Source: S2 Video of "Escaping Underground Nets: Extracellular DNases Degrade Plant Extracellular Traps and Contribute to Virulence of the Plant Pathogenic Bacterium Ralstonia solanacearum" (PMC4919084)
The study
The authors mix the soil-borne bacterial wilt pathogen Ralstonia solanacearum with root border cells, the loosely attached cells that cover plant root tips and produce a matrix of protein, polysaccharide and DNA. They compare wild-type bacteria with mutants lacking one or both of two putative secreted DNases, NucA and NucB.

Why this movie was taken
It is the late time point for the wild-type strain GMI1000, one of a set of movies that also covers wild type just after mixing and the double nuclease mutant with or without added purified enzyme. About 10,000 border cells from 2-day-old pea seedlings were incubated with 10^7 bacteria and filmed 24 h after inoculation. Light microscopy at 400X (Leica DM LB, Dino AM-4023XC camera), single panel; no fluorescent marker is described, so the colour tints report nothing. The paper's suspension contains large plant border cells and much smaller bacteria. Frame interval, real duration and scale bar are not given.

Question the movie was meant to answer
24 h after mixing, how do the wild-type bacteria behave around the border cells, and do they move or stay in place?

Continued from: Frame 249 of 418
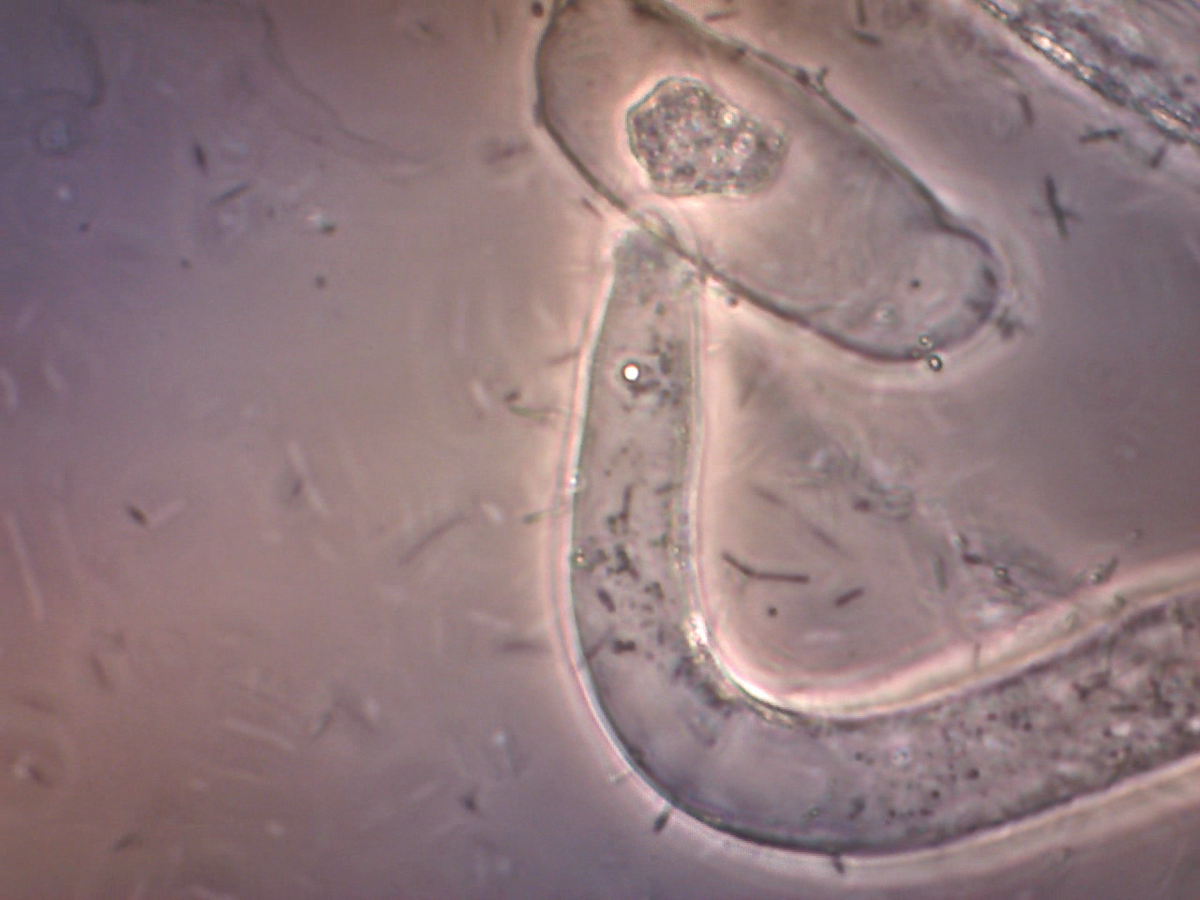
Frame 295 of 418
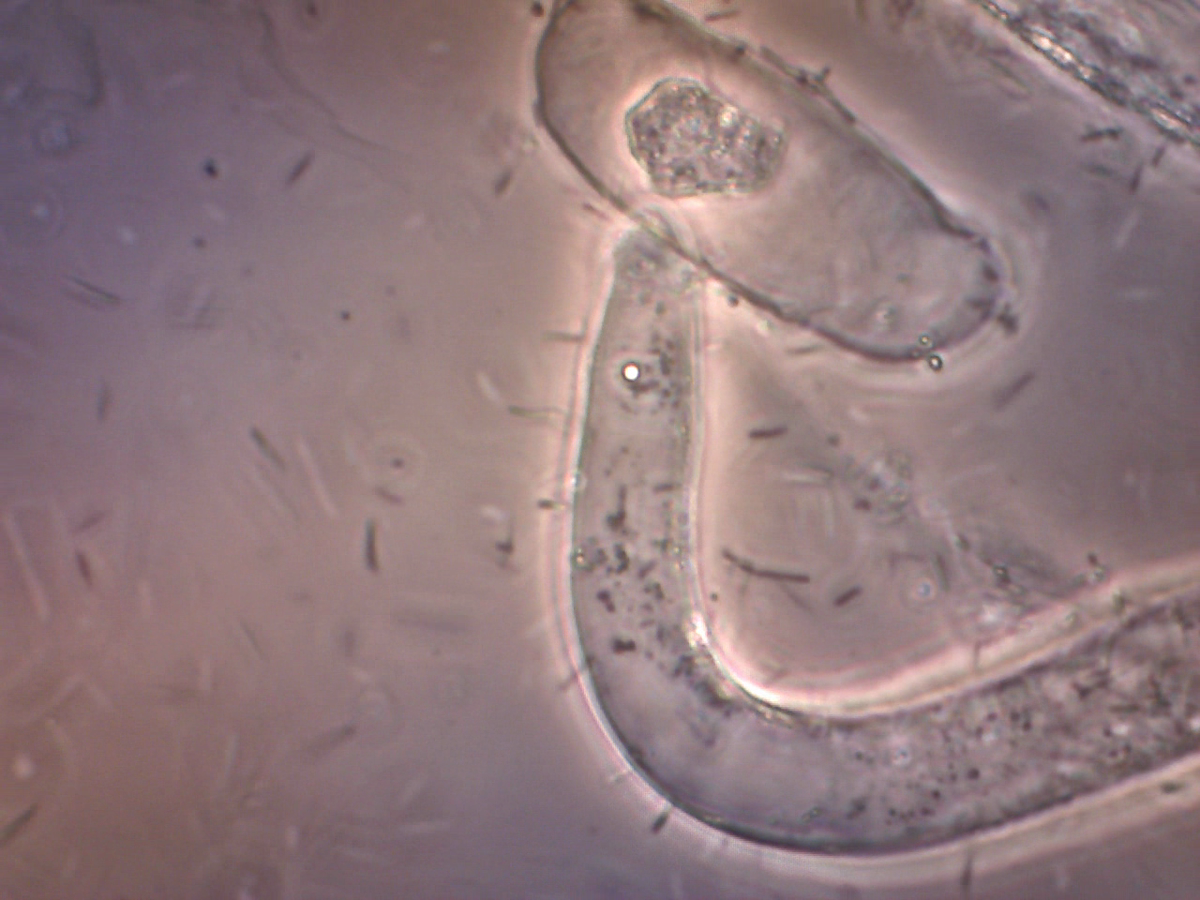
Tethering at the border cell wall leaves bacteria free to pivot, and this interval shows the motion in depth. A rod that projects sideways from the curved cell's outer wall, below the refractile granule, rocks about its contact point and ends as a short dark spot at the same place. It has probably swung nearly end-on, which a single polar attachment would allow, though replacement by another rod is possible. The rod above it also tilts without leaving.

Other contacts are brief: the underside rod that I described as holding its place has gone, and rods meet the outer bend and depart. In the crook, the joined pair and its single neighbour stay put as a small dark body drifts up against the pair.

Outside the bend, a loose group of rods at mixed angles comes into view and soon disperses, while a ringed particle drifts steadily away from the cell, less than a rod's length over the time the rods take to be replaced. That fits independent swimming, not clumping. The border cells do not change.

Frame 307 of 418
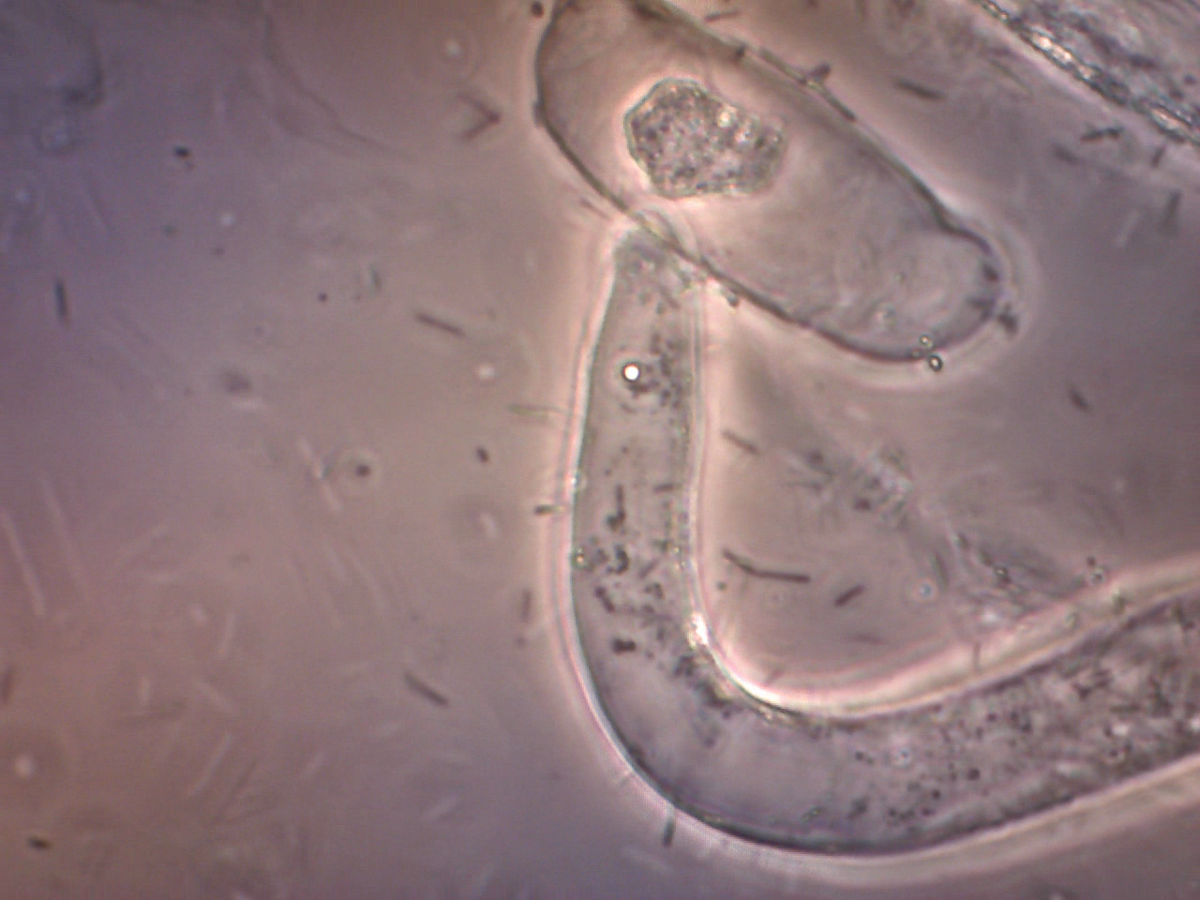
Contact with the border cell wall is brief for some bacteria, and those that leave it do not all swim. One rod at the curved cell's outer wall, level with the refractile granule, and another near the bend move away over two to three rod lengths, turning as they go. Both travel in roughly the direction of the tracer particles, though several times as far, so a faster current at their depth plus Brownian turning could carry them. Nothing shows whether DNase activity freed them.

Other free rods in the same medium clearly swim. One runs straight against the tracer drift toward the neighbouring cell, and another runs straight across the drift, each with its long axis along its path and covering more than a body length between successive camera images. The free population is therefore mixed, with self-propelled runs beside rods that are only drifting. In the crook, a free rod turns through many angles, passing nearly end-on, yet shifts less than its own length, which fits Brownian tumbling.

Attachment persists alongside this: the two projecting outer-wall rods keep their contacts, the rod at the outer bend pivots, and the crook's joined pair and single neighbour stay put. The border cells do not change.

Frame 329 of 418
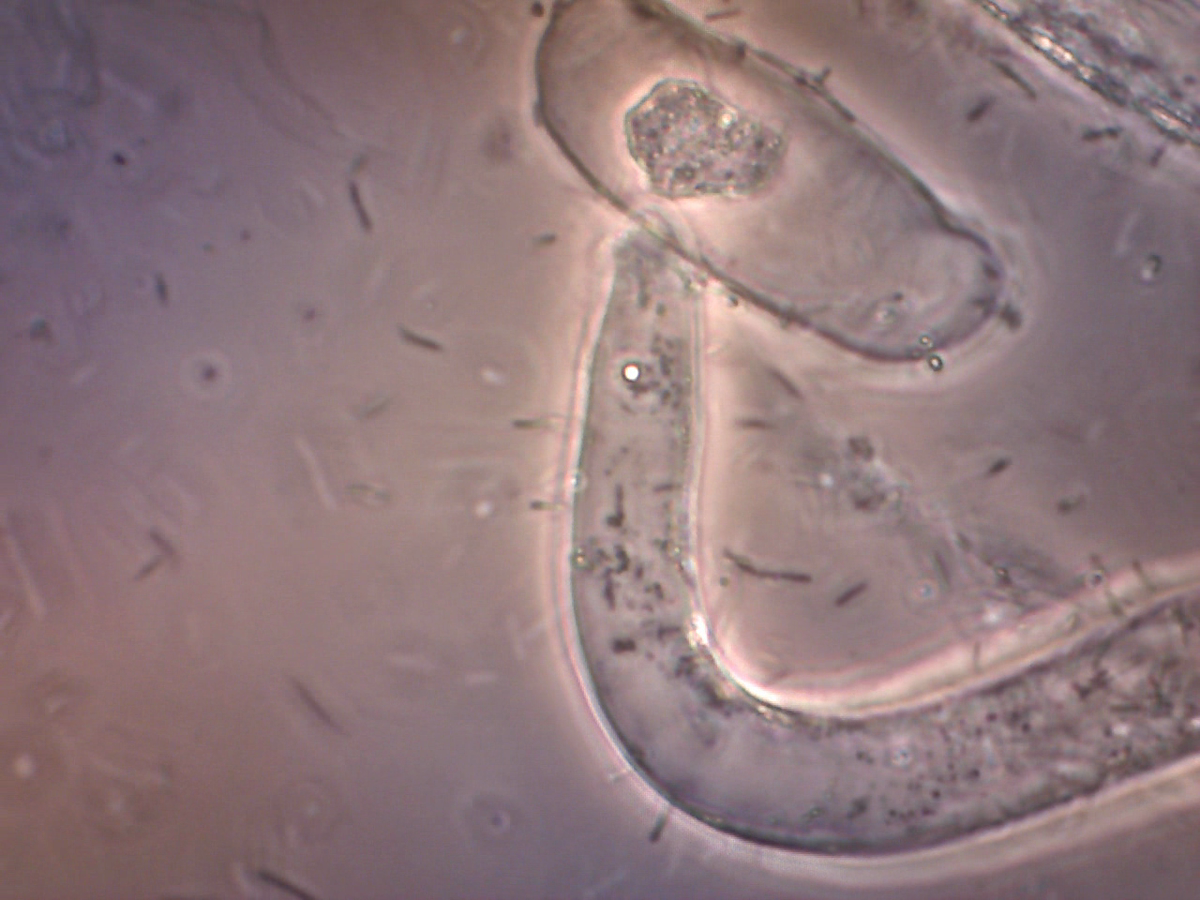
Free bacteria beside the curved border cell divide here into swimmers and drifters. One rod runs straight along its own axis, about a body length in each new camera image, across the tracer drift, which takes self-propulsion. A short, nearly end-on rod instead drifts steadily the same way as a ringed tracer particle, two to three times as far, so it is probably carried passively. The longer rod that came away from the outer wall jitters and turns but shifts less than its own length for most of the interval, as an idle cell would under Brownian motion, before moving farther out.

Attachment persists. The upper outer-wall rod comes into better focus with a small shift along the wall, consistent with pivoting at its contact, and the outer-bend rod tilts. The crook's joined pair and its neighbour stay. Near the third border cell, rods a short distance from its wall keep their places while others come and go, perhaps held by unseen matrix or stuck to glass. On the inner wall of the curved cell's lower arm, short rods project where mainly dots were visible, either newly arrived or tilted into view. The border cells do not change.

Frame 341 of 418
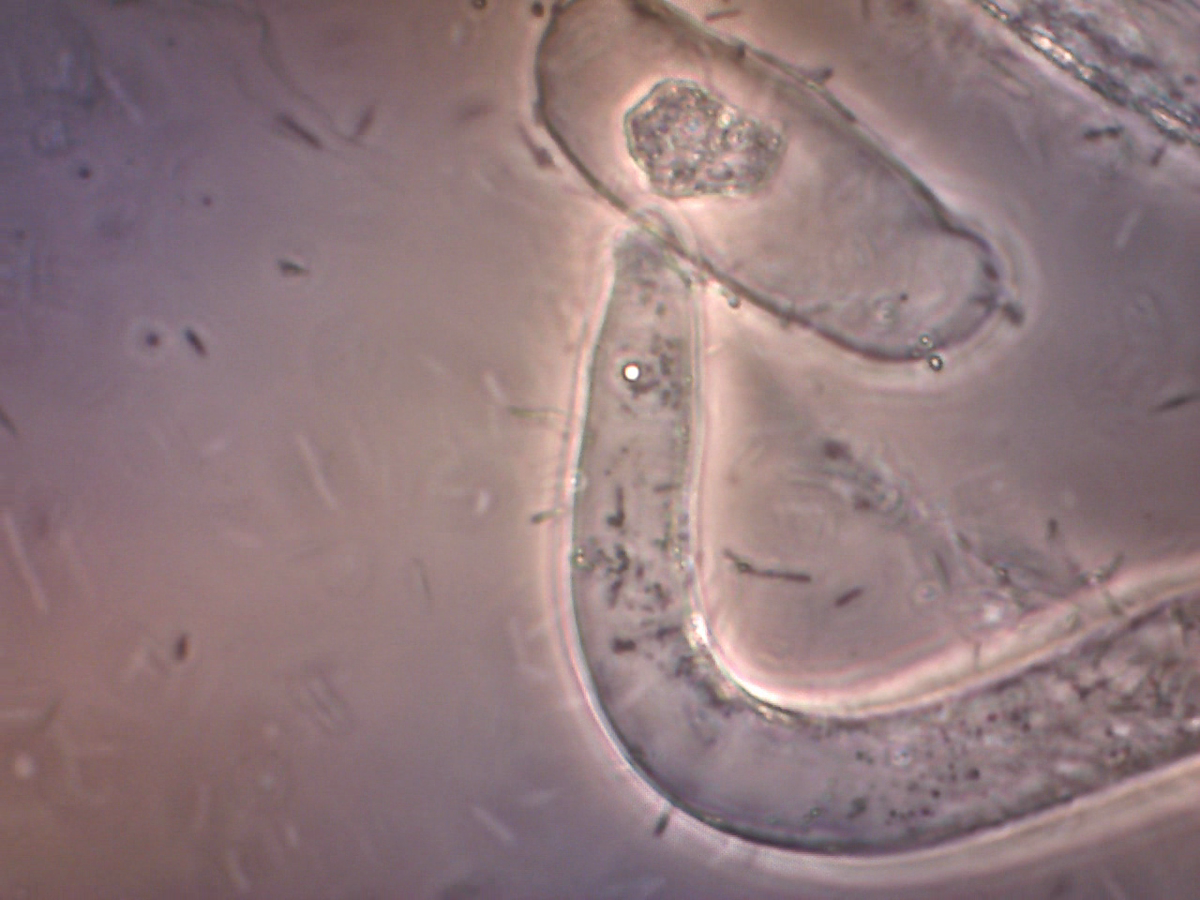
Slow flow visibly carries some free bacteria away from the curved border cell, so release into the medium need not mean active swimming. One rod beside this cell moves away steadily for about three body lengths, on almost the same course as a ringed tracer particle but roughly twice as far. A faster current at its depth would explain that without flagella.

Another rod reaches the left wall of the neighbouring cell late in the interval, where only a defocused body lay earlier. If they are the same bacterium, it travelled against that drift and may be swimming. Whether it adheres cannot be judged yet.

Held bacteria still pivot: the lower outer-wall rod on the curved cell swings its free end down, while the upper one fades and tilts. The crook's joined pair and its neighbour stay, although the single rod nearer the granular band leaves. Near the third cell, two rods remain while others depart, showing that retention there is selective. The border cells are unchanged.

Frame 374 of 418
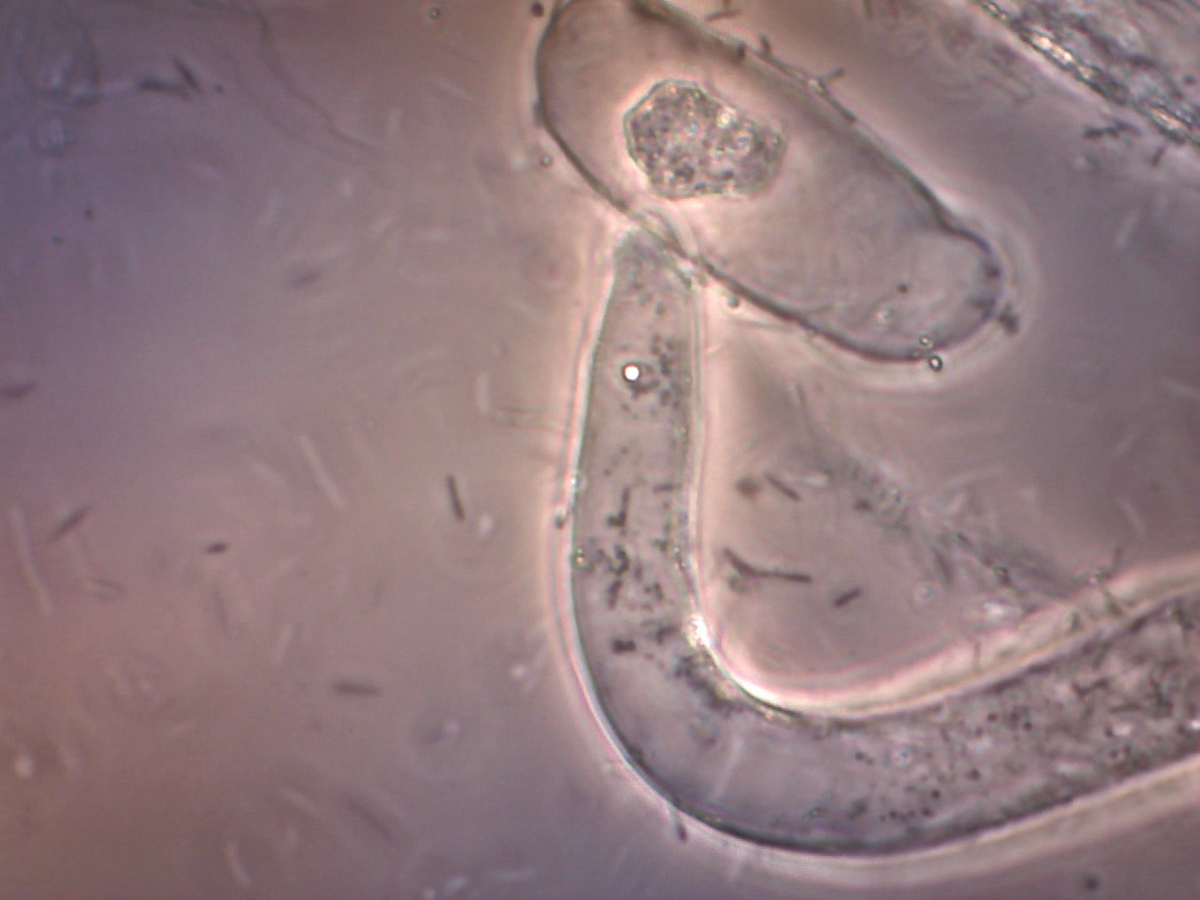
Bacteria in the crook of the curved cell stay anchored while fluid still moves past them. A dark rounded body creeps about two rod lengths toward the inner wall, yet the joined pair and its single neighbour do not follow. Meanwhile a short, probably end-on rod approaches the pair from below and comes to lie under its bent arm. It may be caught on whatever holds the pair, but it could also be passing at another depth.

Single-point attachment again permits large movement at the walls. The lower outer-wall rod progressively turns until only a stub shows beside the curved cell, and the outer-bend rod swings its free end across while keeping its base. Rods on the neighbour's far wall also tilt outward into clearer view.

The late arrival on that neighbour's left wall is reduced to a small dot, so it has either left or turned end-on; lasting adhesion is not shown. In the open medium another rod swims a long, nearly straight run, pointing along its path and crossing the tracer drift, while defocused rods around it stay fixed. The border cells do not change.

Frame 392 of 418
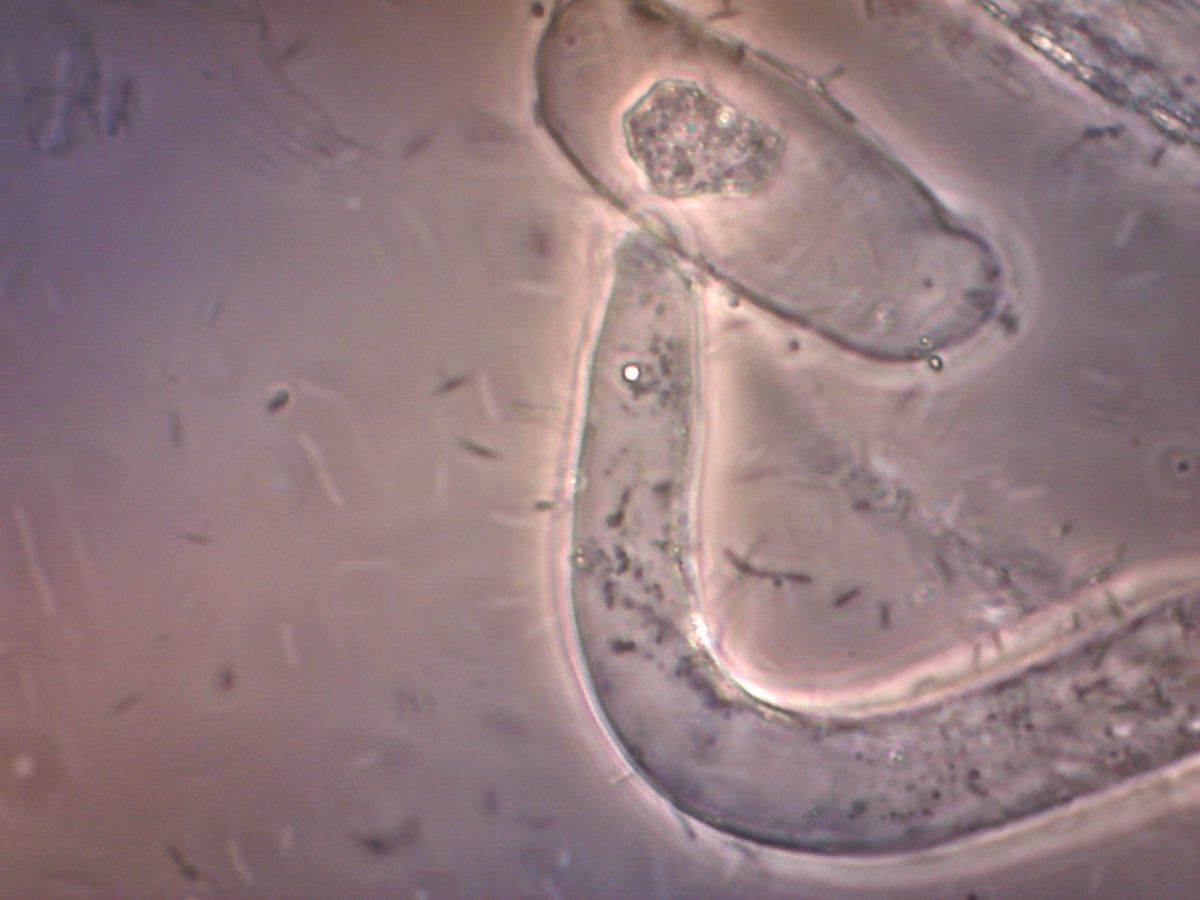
Two bacteria tethered to the curved cell move about their anchors without letting go. The lower outer-wall rod remains a stub for most of the interval. Then a passing rod slants in and seems to touch the contact while the stub is still visible. In the next new image the stub has become a rod projecting sideways, and the visitor lies farther out in the medium. The same bacterium has probably swung from nearly end-on back into the focal plane, perhaps nudged by the visitor, though an exchange cannot be excluded. The outer-bend rod keeps its base while its free end sinks toward the wall. The upper outer-wall rod keeps its place.

In the crook, the joined pair and its single neighbour stay held, but the rod that came to lie under the pair's bent arm is gone early on, so it was passing or only briefly caught. The dark rounded body creeps up to the curved cell's inner wall and slips across its edge. It probably passes at another depth, so flow may continue over or under the cell.

The late arrival at the neighbour's left wall has gone, so its contact was brief. Free rods keep being exchanged while fixed defocused ones remain. The border cells do not change.

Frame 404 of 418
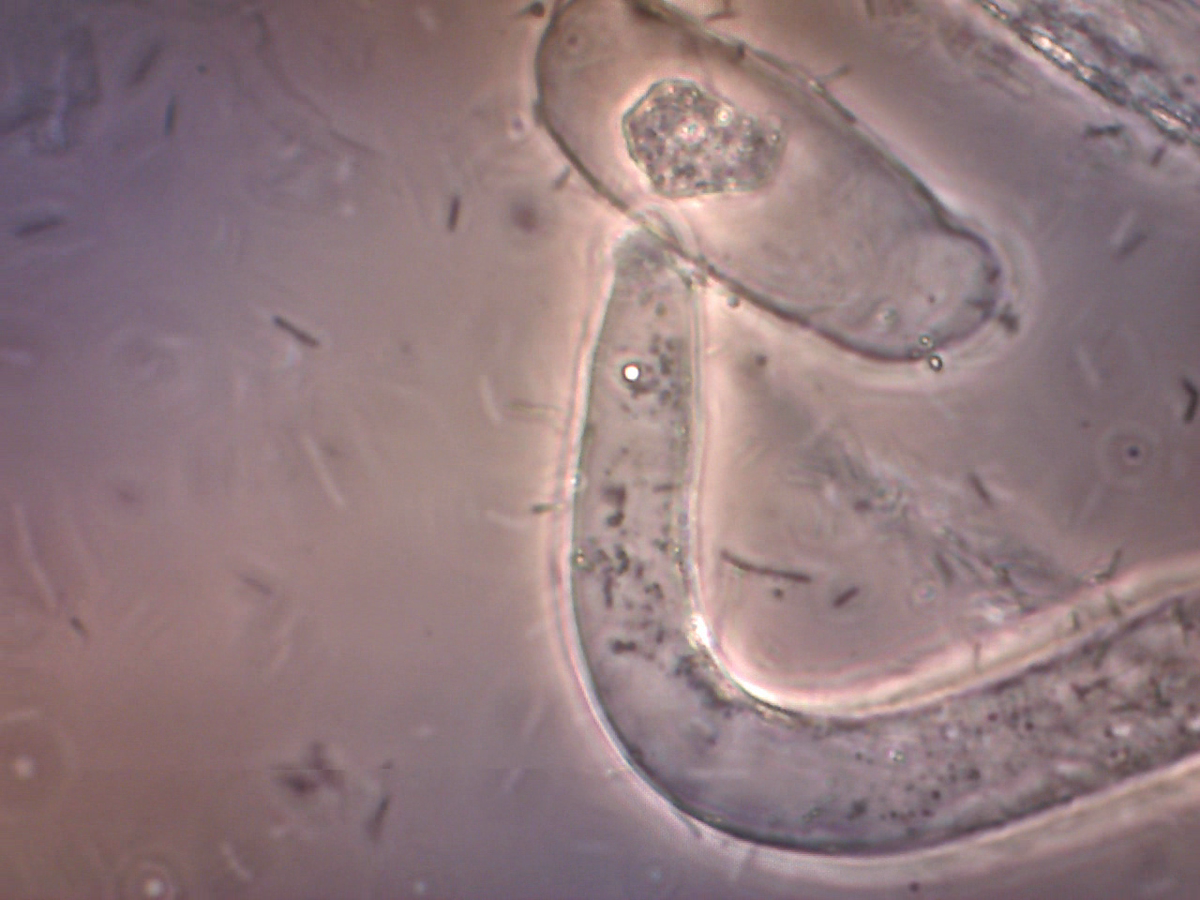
The bacterium tethered at the outer bend of the curved cell settles against the wall. Its free end, which had projected and swung, now lies flush along the cell surface with its base in the same place. Side-on contact could make a polar attachment firmer, though the current may simply be pressing it flat.

Fluid is moving over or under that cell, carrying material across it while tethered bacteria stay behind. A dark smudge, probably the rounded body that reached the inner wall, crosses to the middle of the cell about one rod length on, nearly matching the ringed particle beyond the crook. Drift without a stop at the wall fits passage at another depth and warns that dark marks overlying this cell need not be inside it. Below the bend, a loose clump, probably several bacteria, travels as a group for about two rod lengths, more like passive transport than independent swimming, while a single rod beside the curved cell swims a short straight run.

Against this flow, the crook's joined pair straightens but stays with its single neighbour, while another rod nearby leaves midway. The lower outer-wall rod keeps its contact and tilts only slightly, and the defocused rods in the medium remain fixed. The border cells do not change.

